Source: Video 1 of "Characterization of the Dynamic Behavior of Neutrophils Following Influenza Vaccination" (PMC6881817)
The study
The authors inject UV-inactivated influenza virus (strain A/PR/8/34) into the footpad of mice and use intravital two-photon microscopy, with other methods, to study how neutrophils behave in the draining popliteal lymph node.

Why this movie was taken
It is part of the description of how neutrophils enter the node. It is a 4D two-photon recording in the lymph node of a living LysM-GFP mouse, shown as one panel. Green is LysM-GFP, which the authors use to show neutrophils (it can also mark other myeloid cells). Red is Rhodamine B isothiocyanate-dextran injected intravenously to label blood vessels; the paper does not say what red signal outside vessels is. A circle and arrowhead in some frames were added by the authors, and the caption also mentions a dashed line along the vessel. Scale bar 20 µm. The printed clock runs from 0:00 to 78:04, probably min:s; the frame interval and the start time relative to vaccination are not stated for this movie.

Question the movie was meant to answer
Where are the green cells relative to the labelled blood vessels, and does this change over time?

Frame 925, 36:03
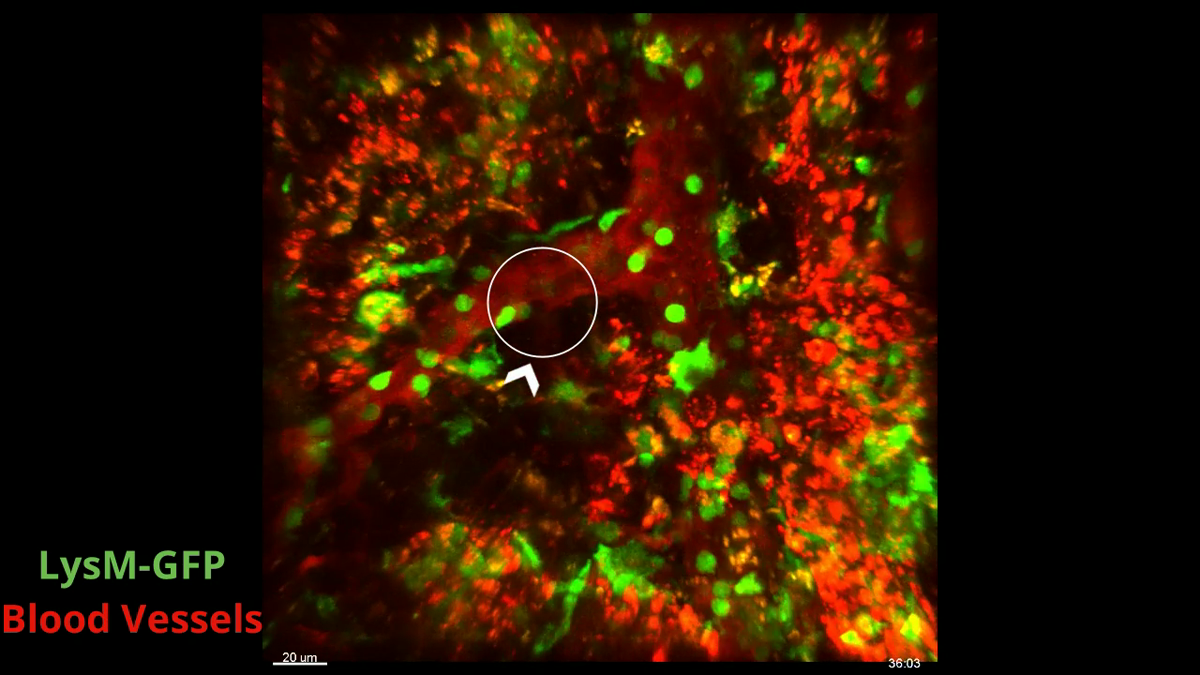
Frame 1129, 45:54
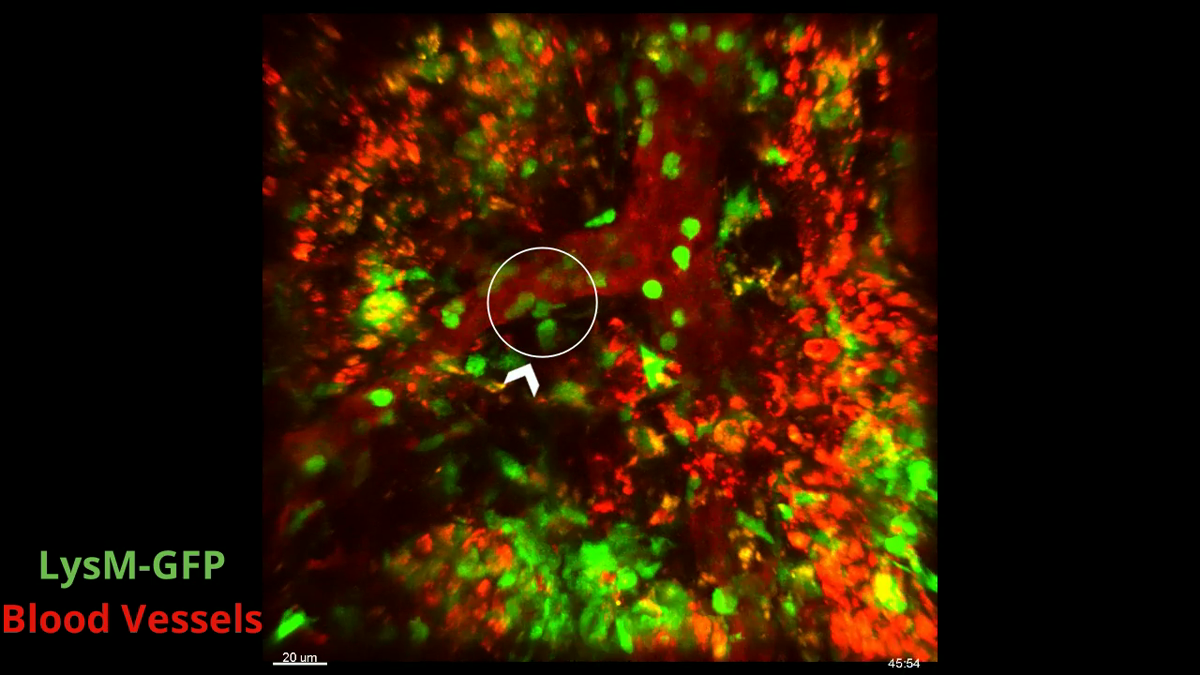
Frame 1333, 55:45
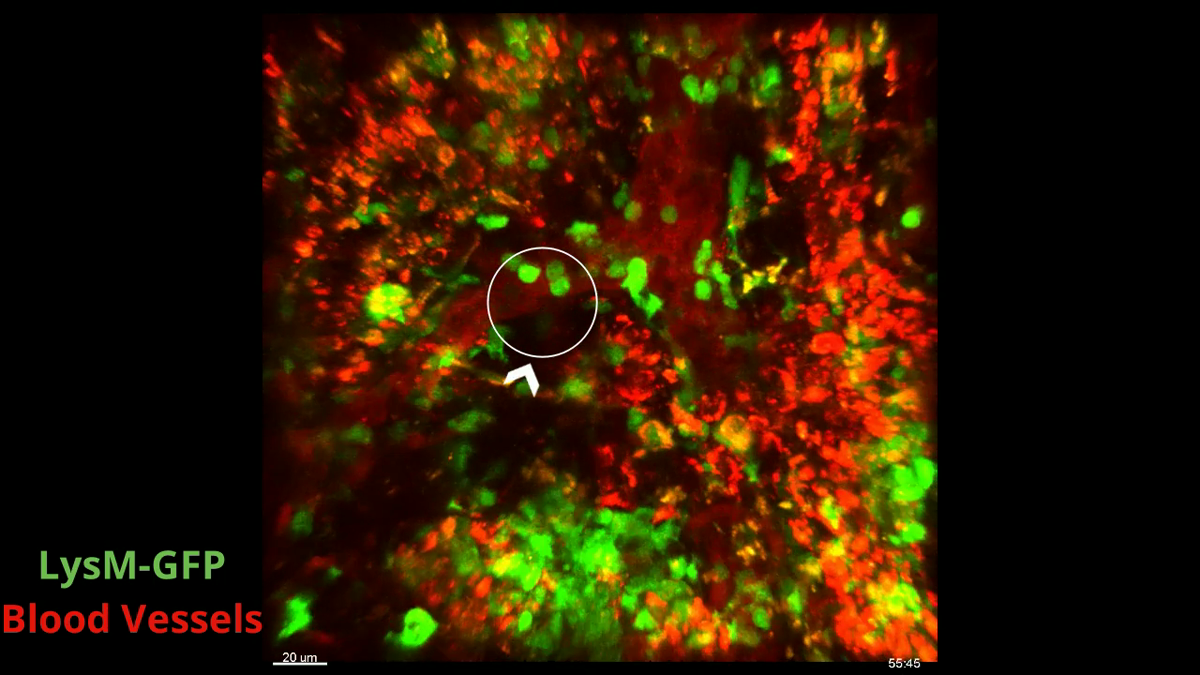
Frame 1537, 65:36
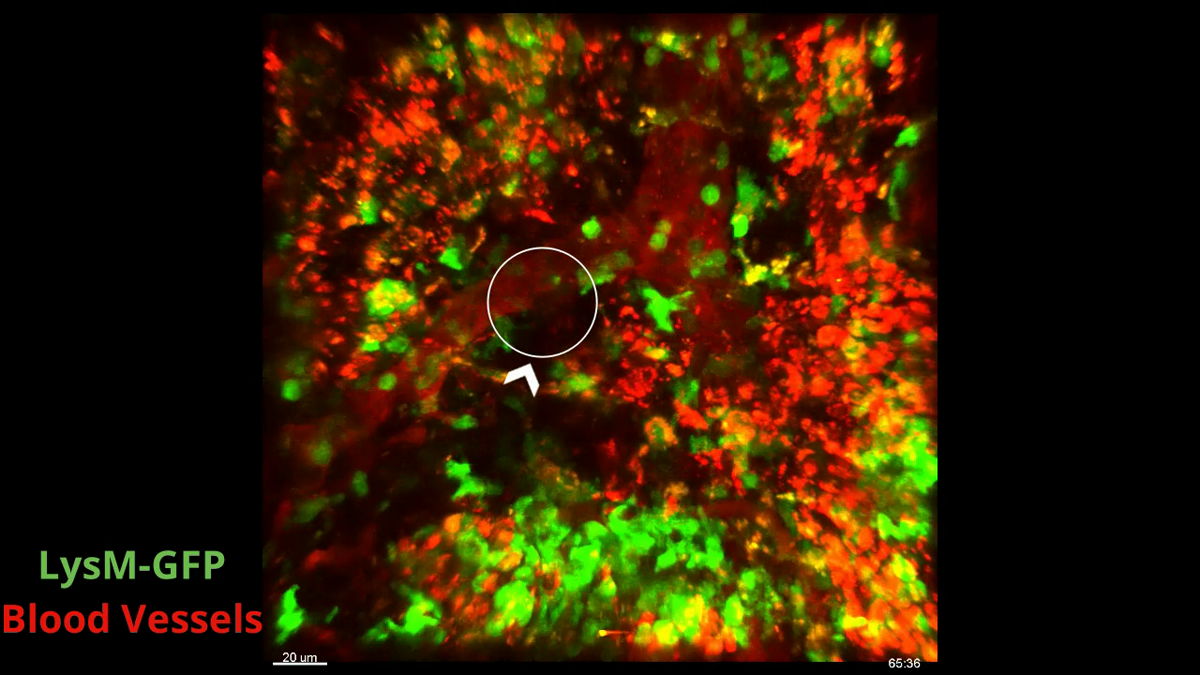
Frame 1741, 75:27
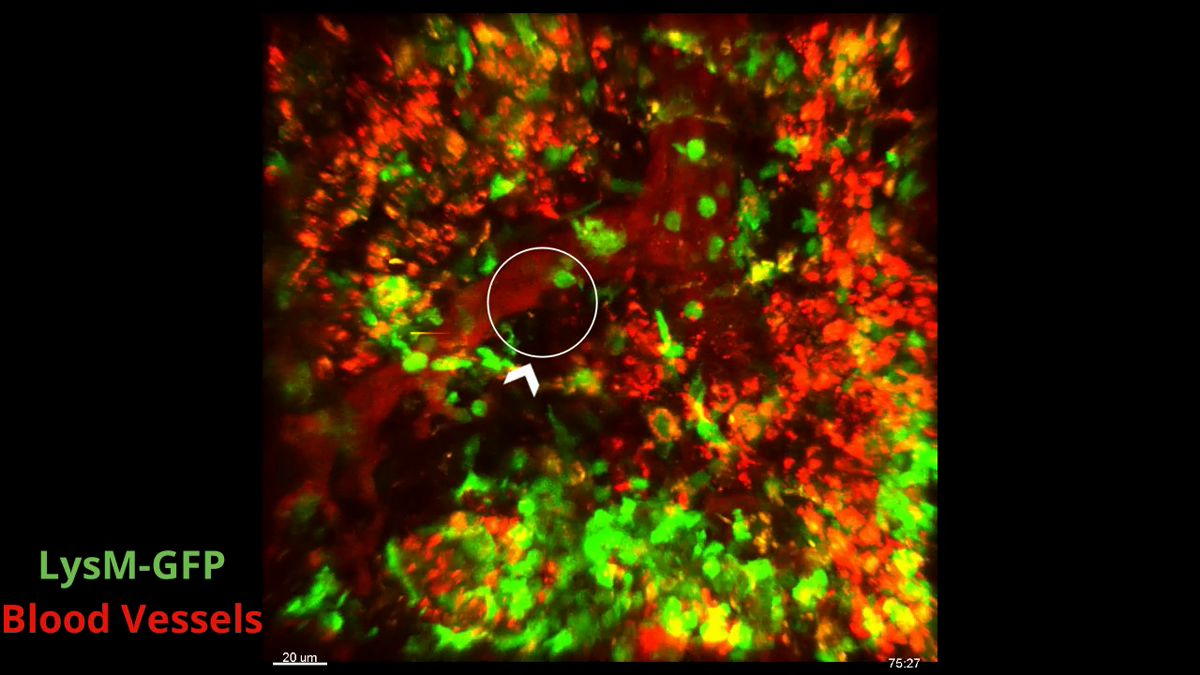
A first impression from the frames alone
GFP cells abruptly gather in one tissue patch and remain there. Seen: GFP coverage rises from roughly 15% to a third between 40 and 44 min while nearby dextran-laden cells keep their positions, plateaus, then spreads from about 60 to 70 min. Known: neutrophil swarms occur in lymph nodes. Inferred: recruitment comes in two steps rather than steadily, so a second trigger or relay may act at about 60 min. Focus change could sharpen the second step.

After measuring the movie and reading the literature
Neutrophil-like swarm forms beside dextran-laden lymph node cells
In one vaccinated mouse's lymph node, green cells that are probably neutrophils packed into one patch of tissue within about six minutes and stayed, as known neutrophil swarms do, while the apparent second burst is tangled up with jumps of the tissue and is not shown to be a separate event.

Limits first: this is one patch in one movie. No single cell was tracked, the flow test has no control centre, and no label here separates neutrophils from other GFP-positive cells or identifies the dextran-laden cells.

After vaccination, neutrophils leave blood vessels in the lymph node and can pack into swarms. The first reader saw green cells gather in a patch of dextran-laden cells and proposed two recruitment steps, perhaps with a second trigger at about 60 minutes.

The first gathering is real. With the box locked to the tissue, the green share rises from about 0.1 to 0.35, with a midpoint at 42 minutes and a 10-90% rise of about six minutes, at all three thresholds. Landmarks do not jump then, and both distant tissue boxes stay flat. A small cluster beside debris is visible at 32-37 minutes. Around the core, green signal flows inward in both outer rings during the rise. Some results go the other way: the core flows outward, the inner ring is not clearly above its earlier level, and the outer ring stays inward on the plateau. Red in the patch also falls slowly. A swarm-type gathering remains the best reading.

The second step does not stand as described. About half of the later gain (0.097 of 0.182) falls in frames where the tissue jumps; the largest jump, at 55.2 minutes, also changes red and green elsewhere. The core does not exceed its first maximum; growth is at the flanks, over about 51-63 minutes, without inward flow in the ring around the core. New flank cells suggest real expansion. A second trigger or relay is untested and not needed. One subcapsular swarm in Movie 6 does level and rise again, so uneven growth is possible.

Among five other movies, one shows a measured deep cluster among dextran-laden cells (Movie 6), one a similar cluster by eye (Movie 4), and the homeostasis movie none by eye.

The paper uses this movie for vessel hotspots; Figure 1G is cropped above the patch. It reports sigmoidal swarms but places them in the subcapsular sinus; an unmarked deep cluster is visible in Figure 6F. Swarms in the medullary and interfollicular node at 3-6 hours after inactivated S. aureus are already published (PMC4401519).

What is left is a known kind of event at a site the paper does not stress. CD169 and F4/80 staining with drift-corrected stacks and cell tracks would decide where it sits and what gathers.

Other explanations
First event (these and the swarm share 100%):
- Axial drift reveals a pre-existing cluster: about 8%. Against: no landmark jump, flat distant tissue. For: slow fall of patch red.
- General influx filling tissue, or other GFP-positive myeloid cells: about 12%. Against: distant tissue flat. For: field-wide green rises from 0.045 to 0.11 over the clip; label not specific.
Splice or display change is excluded as the cause: the cut at frame 721 precedes it by 14 min.
Second event:
- Gradual flank expansion plus motion jumps that sharpen it: about 75%. For: 0.097 of 0.182 gain in jump frames, core not rising above its first maximum.
- Motion or axial shift alone: about 15%. For: red also rises. Against: new separate flank cells.
- A separate second trigger or relay: about 10%. Against: onset spread over about 51-63 min and no inward flow in the 60-130 px ring (-0.05 to -0.29). For: plateau then rise in one subcapsular swarm of Movie 6.
What triggered the first event is a separate, untested question; imaging-laser damage cannot be excluded, since deliberate laser damage makes swarms in lymph nodes (PMC4401519).

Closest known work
Nearest, opened: PMC4401519. After inactivated S. aureus near the mouse inguinal node, neutrophils between 3 and 6 h moved back into the parenchyma and swarmed in the medullary region and interfollicular zone. Same: deep-node swarms, inactivated agent, LysM-GFP used in that study, similar hours. Different: bacterium instead of influenza; its "waves" are recruitment to the node, not growth of one patch. Left as new: only that a similar gathering is seen after inactivated influenza vaccine, in 1 patch here and 1 measured unmarked cluster in Movie 6.
PMC6881817 (source, opened): same vaccine and reporter, sigmoidal swarms, assigned to the subcapsular sinus.
PMC8393351 (opened): neutrophils in subcapsular and medullary sinuses; the search returned no swarm passage in the text.
PMC8231499 (abstract only): lymph-derived neutrophils locate in subcapsular and medullary sinuses.
PMC7372224 (abstract only): swarms self-organised by LTB4 and calcium alarm signals in damaged tissue.

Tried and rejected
Box drift as the cause of the first rise: rejected, same rise fixed or locked. Three colour thresholds: same timing. First flow run failed for memory; repeated on a smaller window. A sharp step at 60 min: not found; the sharpest change is at 55.17 min with a field-wide motion jump. Published two-step growth of a single lymph node patch: none seen in titles and abstracts. Not run: single-cell tracking, flow toward control centres, drift check in Movie 6, growth measurement in Movie 4.

